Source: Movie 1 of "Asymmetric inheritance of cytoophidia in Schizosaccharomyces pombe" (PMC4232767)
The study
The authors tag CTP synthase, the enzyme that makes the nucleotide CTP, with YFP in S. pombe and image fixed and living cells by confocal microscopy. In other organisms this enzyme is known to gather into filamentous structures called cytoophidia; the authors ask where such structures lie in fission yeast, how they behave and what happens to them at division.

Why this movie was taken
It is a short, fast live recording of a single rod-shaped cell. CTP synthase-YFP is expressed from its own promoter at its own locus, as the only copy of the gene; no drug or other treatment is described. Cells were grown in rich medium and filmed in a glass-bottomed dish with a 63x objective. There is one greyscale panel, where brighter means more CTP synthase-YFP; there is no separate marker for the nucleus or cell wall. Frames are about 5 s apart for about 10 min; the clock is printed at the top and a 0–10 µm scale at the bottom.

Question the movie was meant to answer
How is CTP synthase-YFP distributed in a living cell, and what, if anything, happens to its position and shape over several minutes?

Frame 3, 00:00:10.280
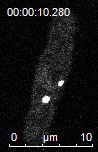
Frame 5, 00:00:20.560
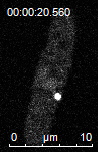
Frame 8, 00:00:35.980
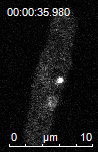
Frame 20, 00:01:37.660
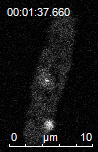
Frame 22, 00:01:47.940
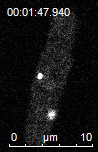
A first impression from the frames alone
Smaller CTP synthase assembly behaves as if held on a spherical shell: sharp at the rim, blurred over the middle. In the frames shown, I judged positions by eye against a fixed mid-cell centre. Compact, saturated sightings of the smaller body fall about 0.8-1.4 µm from that centre (frames 3, 7, 8, 14, 21, 22, 24, 25, 44, 95, 104, 105, 116). The two most central sightings, about 0.5-0.6 µm out (frames 20 and 99), are a streak in haze and a dim speckled spot. A body moving on a sphere cut near its equator should look like this: in focus at the rim, above or below the section when it projects onto the middle. A body free inside the sphere should sometimes be sharp near the centre. This goes beyond the summary's point that it stays within the area: it suggests attachment to, or exclusion toward, the nuclear envelope. Some rim sightings are also dim (57, 107), so the relation is one-way and the sample is small.

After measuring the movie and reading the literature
Small nuclear enzyme filament stays at nuclear edge
In living fission yeast the small CTP-synthase body in the nucleus moves around close to the nuclear boundary and was not caught bright in the middle in any of the four cells measured, which the source paper already reports and draws.

Fission yeast gathers CTP synthase into two bodies: a large one in the cytoplasm and a smaller one in the nucleus. The first reader proposed that the smaller one behaves as if held on a spherical shell, sharp at the rim of the mid-cell area and blurred over its middle.

What failed comes first. Brightness and width do not vary significantly with distance from the centre (p=0.14 and 0.15). Twenty of 30 dim sightings are far from the centre, and most central ones are dim but compact. Bright implies rim; rim does not imply bright. The tests that could show attachment (envelope marker, z-stacks, perturbation) cannot be run on these movies.

The positional part holds. I tracked the body through all 118 frames after drift correction; the detector gave no false hits in empty cytoplasm. The nuclear outline was taken from diffuse enzyme, independently of the body. None of 28 bright sightings fell within 0.8 µm of its centre, although the closest was at 0.81. Because frames are not independent (8 runs), I simulated bodies moving with the measured step size. Free movement through the nucleus reproduced this with P at most 0.010; free movement outside the dark, presumed nucleolar, region with P at most 0.062 and usually below 0.02. A peripheral layer fits, but its thickness is not fixed: 0.2 µm fits broadly and 0.4-0.6 µm fits for a larger nucleus.

Movie 2 repeats this in three of three measured cells: 0 of 61 bright sightings inside 0.62 of the ring radius. Two of the three also pass with a centre not derived from the body; the third has a smaller, looser ring and no usable outline. Four cells are therefore counted in all. Movies 3 and 4 were not testable.

The best explanation is the nuclear cytoophidium roaming near the envelope. That it lies on the inner side rests on the paper's Ish1 image, because ring size against haze agrees in the main cell but not in Movie 2. Attachment versus simple exclusion to the periphery is untested.

In substance this is in the source paper. Its text says the nuclear bodies' traces mostly stay at the nuclear periphery and raises tethering to the envelope; Fig. 5B-E shows the rings and draws them in red. All six figures and the supplement were checked. A later transport study tracked only cytoplasmic bodies. What is left as new is a numerical test that supports the authors' reading, and a caution that the focus argument on its own is not significant.

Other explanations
1. Free movement through the whole nuclear volume, about 3%. For: often lost, only 8 bright runs, and a circle-fit test on 8 independent points alone would not exclude it (P=0.12). Against: random-walk P at most 0.010; 3 further cells agree.
2. Free movement except in the dark round region (presumed nucleolus), about 4%. For: the dark region is real, and P reaches 0.062 in the most favourable setting. Against: most settings give P under 0.02; diffuse nucleoplasm also lacks bright visits; repeats in Movie 2.
3. Peripheral without a tether (crowded out, or a stiff rod along a curved wall), about 45%, not separable from attachment here. A loose layer is allowed by the data.
4. On the outside of the envelope, about 3%. Against: Ish1 image; bright ring slightly smaller than the haze outline in the main cell (1.25 vs 1.37-1.53 µm). In Movie 2 the ring is about the size of the haze circle or slightly larger (1.36 vs 1.22-1.34; 1.21 vs 1.14-1.19 µm), so ring size alone does not decide.
5. Artefact, about 1%. Drift small, no duplicated frames, no false detections in control region; clipping affects peaks, not positions.

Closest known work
Nearest: PMC4232767 (source, opened by keyword passages): same cells, same peripheral trace, same tether suggestion. Left as new: only a numerical test against volume-filling movement. PMC6292696 (opened by keyword): 2018 study of cytoophidium transport in S. pombe; tracks only cytoplasmic bodies and states the small nuclear ones were excluded, so different. PMC6868507 (opened by keyword, no match on nuclear envelope, N-/nuclear cytoophidia or nucleolus). PMC11432714, PMC10779087, PMC6779450: search results only, not opened.

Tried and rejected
Width or peak against distance: not significant. Broad-blur search over the centre: little extra. My earlier figure of a 'thin, about 0.2 µm' layer: withdrawn, since thicker layers fit too. Avoidance of the envelope next to the dark region: suggested by a gap in the main cell but contradicted in Movie 2's lower-right cell, frames 29-33. Ring smaller than haze as proof of inner side: not upheld in Movie 2. Not possible here: envelope marker, z-stacks, tether perturbation.

